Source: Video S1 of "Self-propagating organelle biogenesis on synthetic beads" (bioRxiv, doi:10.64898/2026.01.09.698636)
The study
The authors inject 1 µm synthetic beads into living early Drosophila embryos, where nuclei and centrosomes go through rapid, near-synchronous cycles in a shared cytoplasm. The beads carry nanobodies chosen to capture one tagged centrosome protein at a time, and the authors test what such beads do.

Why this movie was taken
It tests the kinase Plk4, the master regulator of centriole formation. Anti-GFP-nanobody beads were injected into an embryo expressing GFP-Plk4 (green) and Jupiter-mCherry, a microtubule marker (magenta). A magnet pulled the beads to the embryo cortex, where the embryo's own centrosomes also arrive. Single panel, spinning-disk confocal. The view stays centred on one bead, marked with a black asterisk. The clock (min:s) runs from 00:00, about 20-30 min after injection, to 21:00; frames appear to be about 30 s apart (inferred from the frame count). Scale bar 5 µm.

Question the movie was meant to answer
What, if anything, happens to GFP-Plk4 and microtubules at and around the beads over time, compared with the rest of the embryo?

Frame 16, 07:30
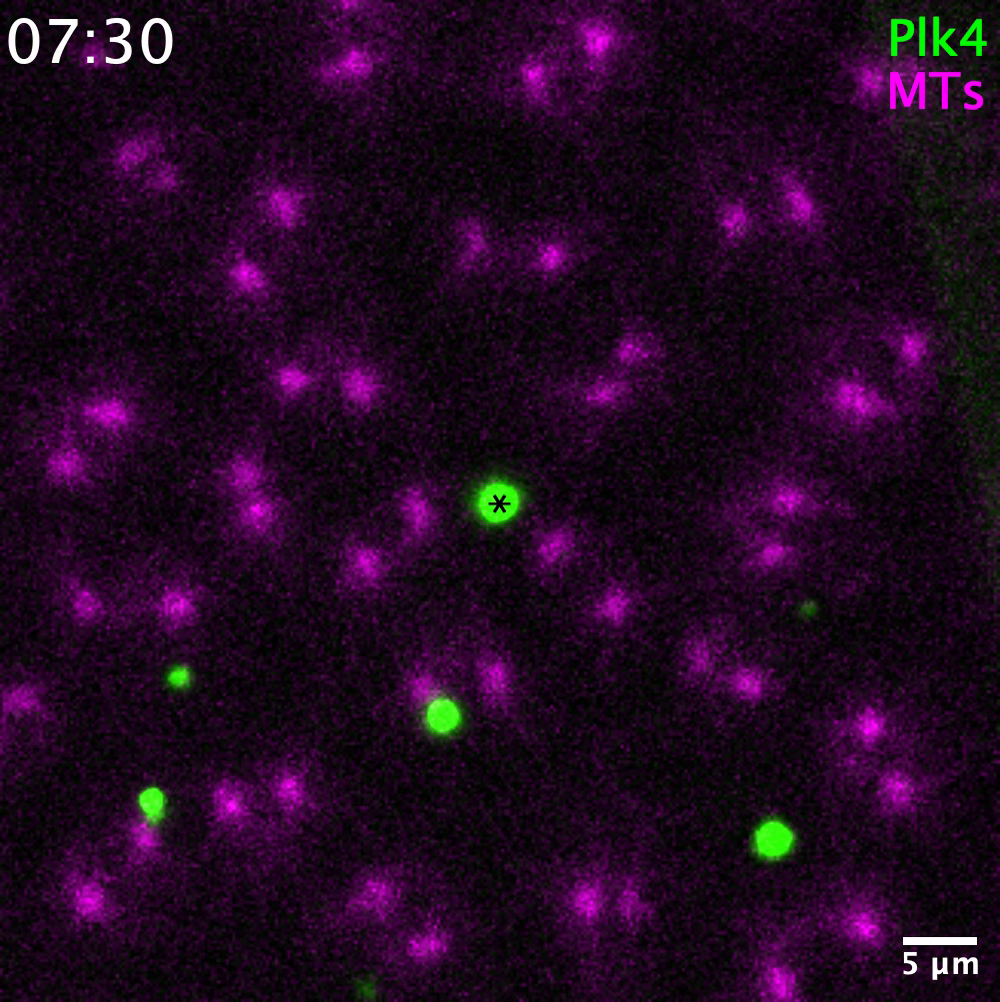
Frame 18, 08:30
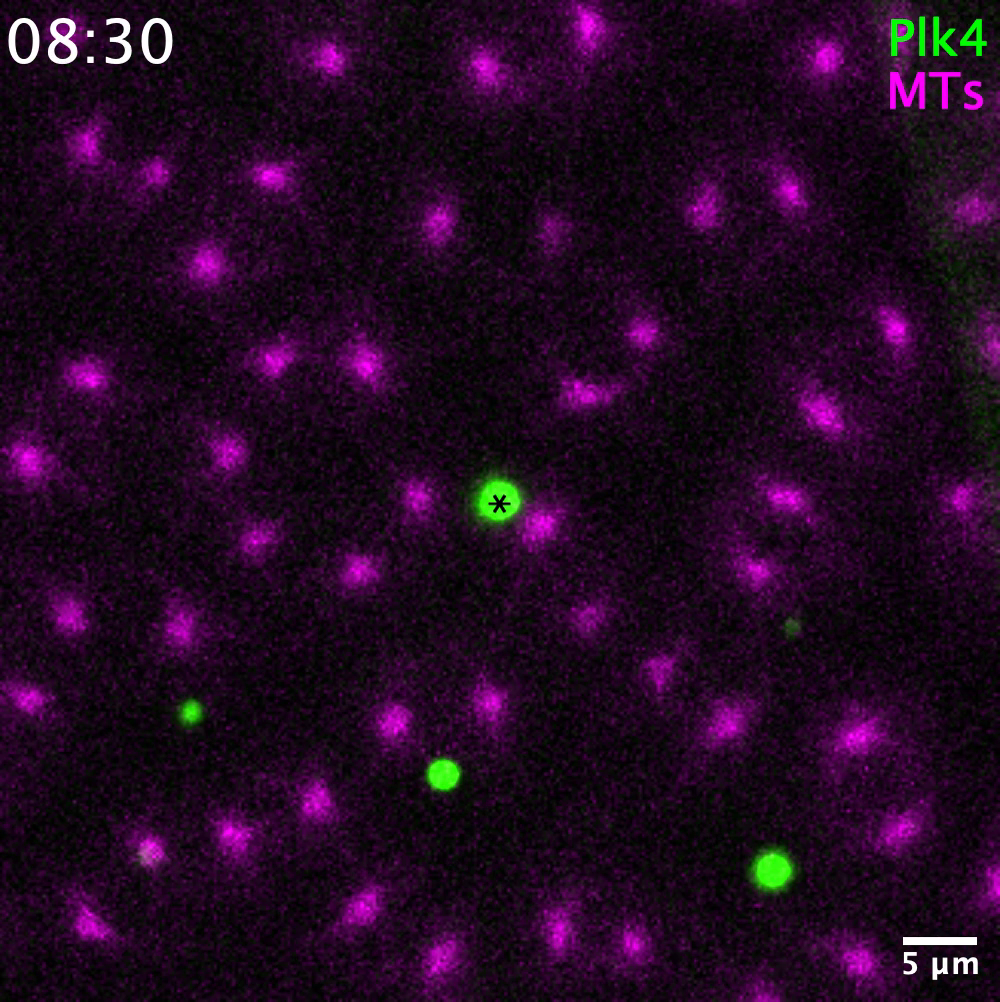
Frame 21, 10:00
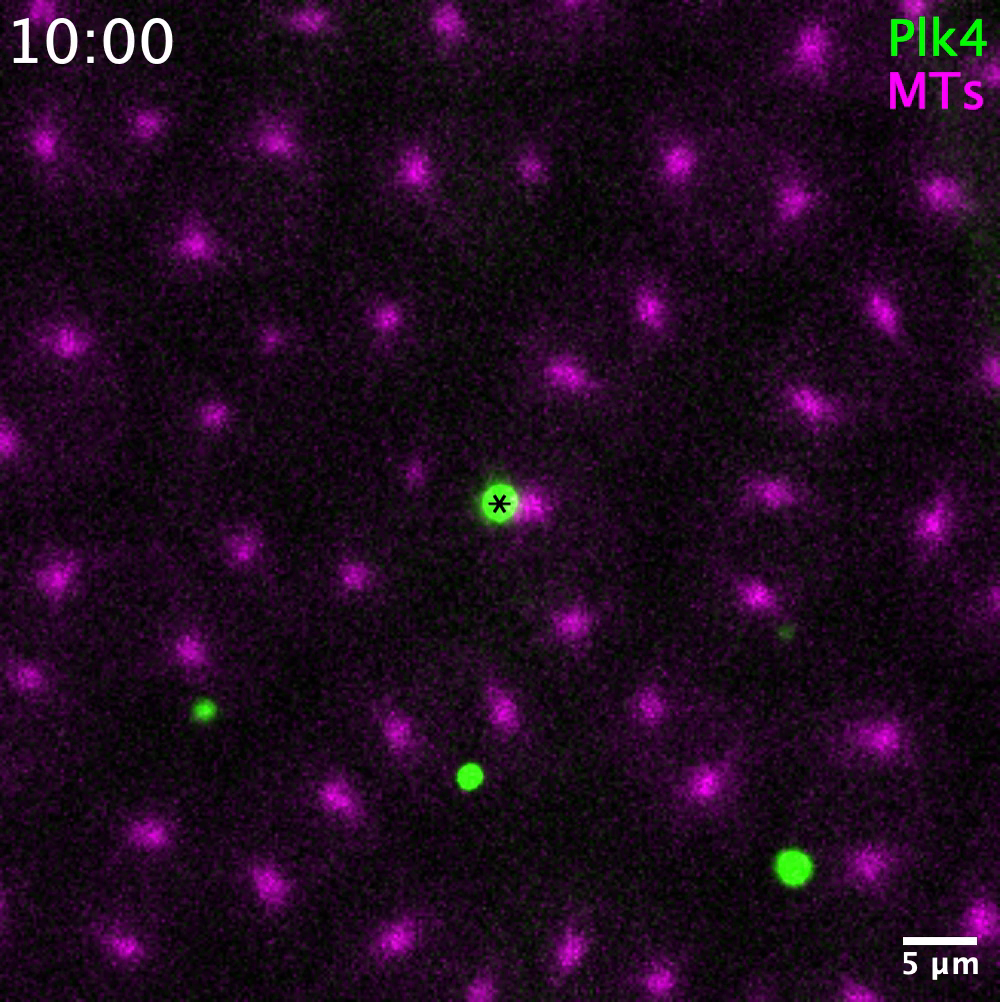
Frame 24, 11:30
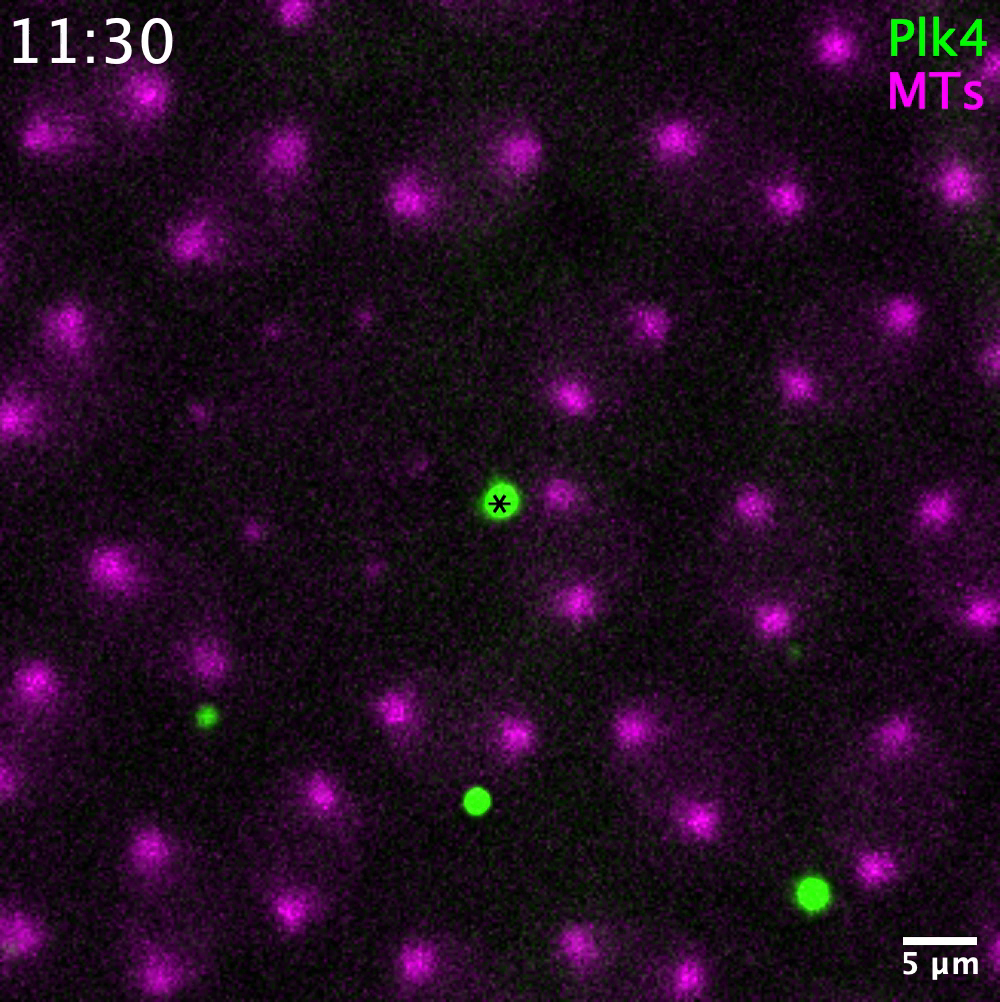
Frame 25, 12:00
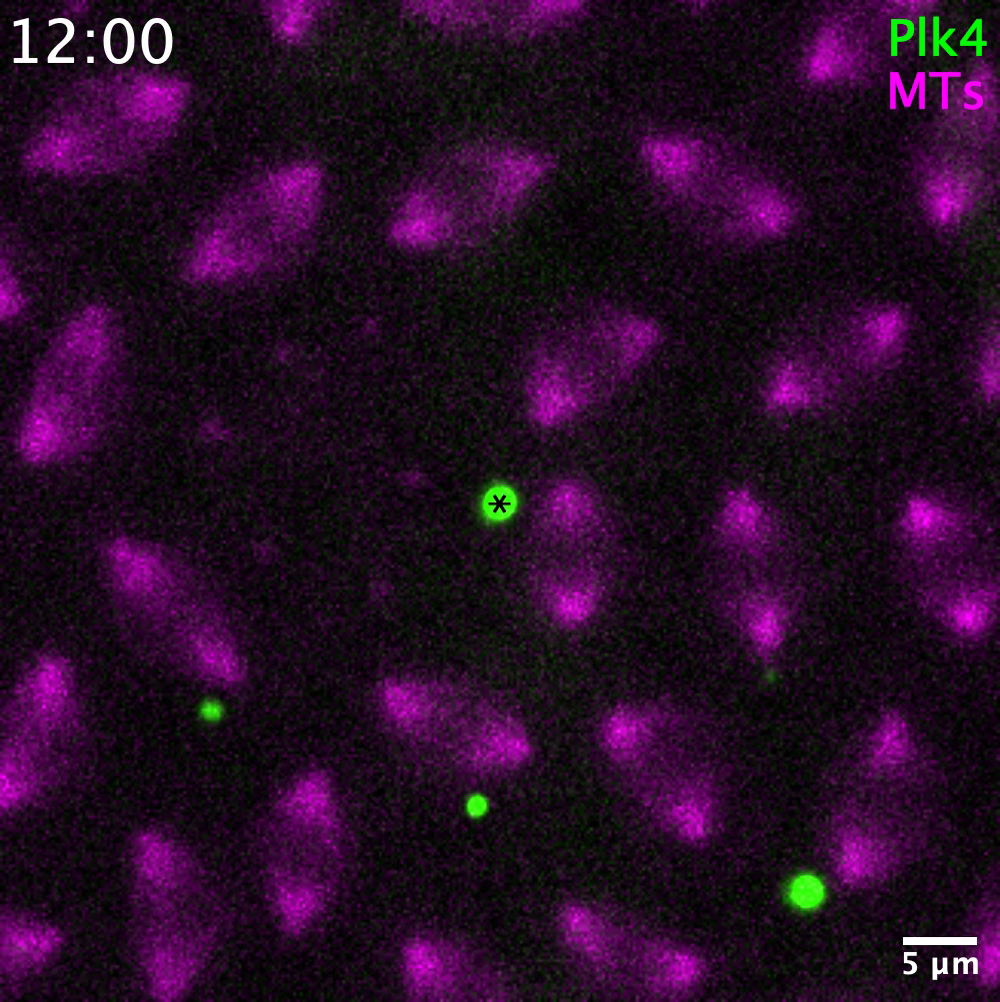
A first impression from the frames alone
Centrosomes without a visible nucleus miss the mitotic brightening. Frames: the nuclear Jupiter haze among these asters disappears by 09:30. When neighbouring asters brighten and round up at 11:30, these stay small and dim and build no spindles at 12:00. Inference: in a shared cytoplasm, mitotic centrosome strengthening may need something local, such as a nearby nucleus or its released contents, or damage signalling may have inactivated these centrosomes. Established: fly embryos can inactivate centrosomes and drop damaged nuclei from the cortex. Depth is a serious alternative in a single plane.

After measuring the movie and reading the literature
Centrosomes lacking a nucleus stay dim in mitosis
In one fly embryo, six centrosomes left behind by a failed three-poled division did not gain microtubules when neighbours with nuclei did, and in a second embryo most centrosome-like particles without a nucleus also stayed dim while remaining in focus; whether a missing nucleus is the cause was not tested.

Not tested: depth or PCM in the main movie, DNA, Chk2, or any change to a nucleus. Cause and mechanism are inference.

When a fly embryo enters mitosis, microtubules at centrosomes fade, then rise as nuclear envelopes open. The first reader saw six asters that missed the rise, and that is in the pixels. They descend from a nucleus with three centrosomes that built a three-poled spindle. At 08:30 they match neighbours (ratio 1.01). From 11:00 to 11:30 integrated signal falls in 6 of 6 and rises in 19 of 19 neighbours. By peak the groups overlap: two of the six rise slightly.

Other details limit the reading. Fading starts before mitosis. A haze and a small late spindle in the gap suggest that a nucleus lies deeper, and one aster joins its pole; all six recover. Bead sizes and falling background suggest that depth contributes.

Video S4 tests depth, though in a different object. Its nucleus-free dots, presumed bead-born particles, carry visible GFP. Microtubules do not rise in 8 of 10 free dots and rise in 5 of 6 attached ones, while median GFP is unchanged (0.97, 0.96). Two free dots rose (1.02, 1.32) and one attached dot fell (0.88). Hand tracking in the same movie gave 7 of 7 and 2 of 2, but was not blind. One earlier automatic free track rose (1.47). The attached rise is brief: mean 118, then 174, then 115 two minutes later. In S8 the measurement failed, though images agree by eye.

The best reading, about 0.55, is that the brief microtubule rise needs a nearby nucleus. Depth (0.25 for the main movie) and damage signalling (0.15) remain open there. It should not be called missing centrosome maturation: Spd-2 on nucleus-free beads follows that of centrosomes (Fig 2E).

The paper has part of this: Fig S8 says beads and particles have short arrays in mitosis, 'like the endogenous centrosomes', Fig 3B shows it, and Fig 2A prints this event unremarked. Figs S5 and S7 do not address it. Free centrosomes after nuclear loss are known (PMC3566930). What is left is the contrast with attached centrosomes at the same moment, in six asters from one event and ten free dots from one embryo. A fair next step is z-stacks with Cnn, Spd-2 and histone markers, with and without Chk2.

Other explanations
1. Depth in the main movie: the asters sank with their nucleus. For: bead size changes, falling gap background, haze and late spindle, early fading. Against: S4 shows the same with GFP nearly steady; asters shrink rather than blur. About 0.25 as main cause there; a contribution is likely.
2. Chk2 centrosome inactivation after the failed division. For: short late spindle and sinking nucleus resemble PMC3566930. Against: fading begins in interphase, all six recover, and S4 free objects behave alike with no evident damage. About 0.15; not separable here.
3. S4 particles are intrinsically weak MT organisers. For: CLiPs vary in content (Fig S3). Against: free and attached start equal at frame 17 (169 v 164). About 0.1 for S4.
4. GFP-Plk4 or bead effect. Against: tracked neighbours, including one beside the marked bead, brighten. Under 0.05.

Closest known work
Nearest: source preprint 10.64898/2026.01.09.698636, Fig S8 (opened): nucleus-free particles have short mitotic arrays. Left as new: the same-moment contrast with attached centrosomes, and six endogenous asters that follow it.
PMC3566930 (opened, passages): free centrosomes after nuclear fallout and Chk2-dependent inactivation in fixed mof embryos; their microtubules are not followed through a cycle in passages read.
PMC10898259 (opened, passages): PCM clients decline shortly before mitosis; nothing found on detached centrosomes.
PMC9910410 (opened, passages): free asters beside spindles in D. ananassae; no measurement through mitotic entry found.
PMC4659922 (opened, passages): review; the Ran role in syncytial embryos is unclear.
PMC10911390 (title and abstract only): positioning of nucleus-free asters.

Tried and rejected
A check (automatic classing, no tracking) mixed weak noise spots into the free class; its free mean rises from frame 19 to 20 (20.1 to 43.7) as class membership changes, so it cannot test the claim. A check kept 1 free and 3 attached tracks; the free one rose (1.47), against the claim. A check (hand tracks, not blind) gave a clean split that the larger automatic set in a check softened. Within a check, tracks A, E and G rise again slightly from frame 20 to 21 (88 to 93, 80 to 94, 84 to 95), and low early GFP values for B and G look mis-centred. S8 measurement failed. Permanent inactivation was rejected because all six recover.

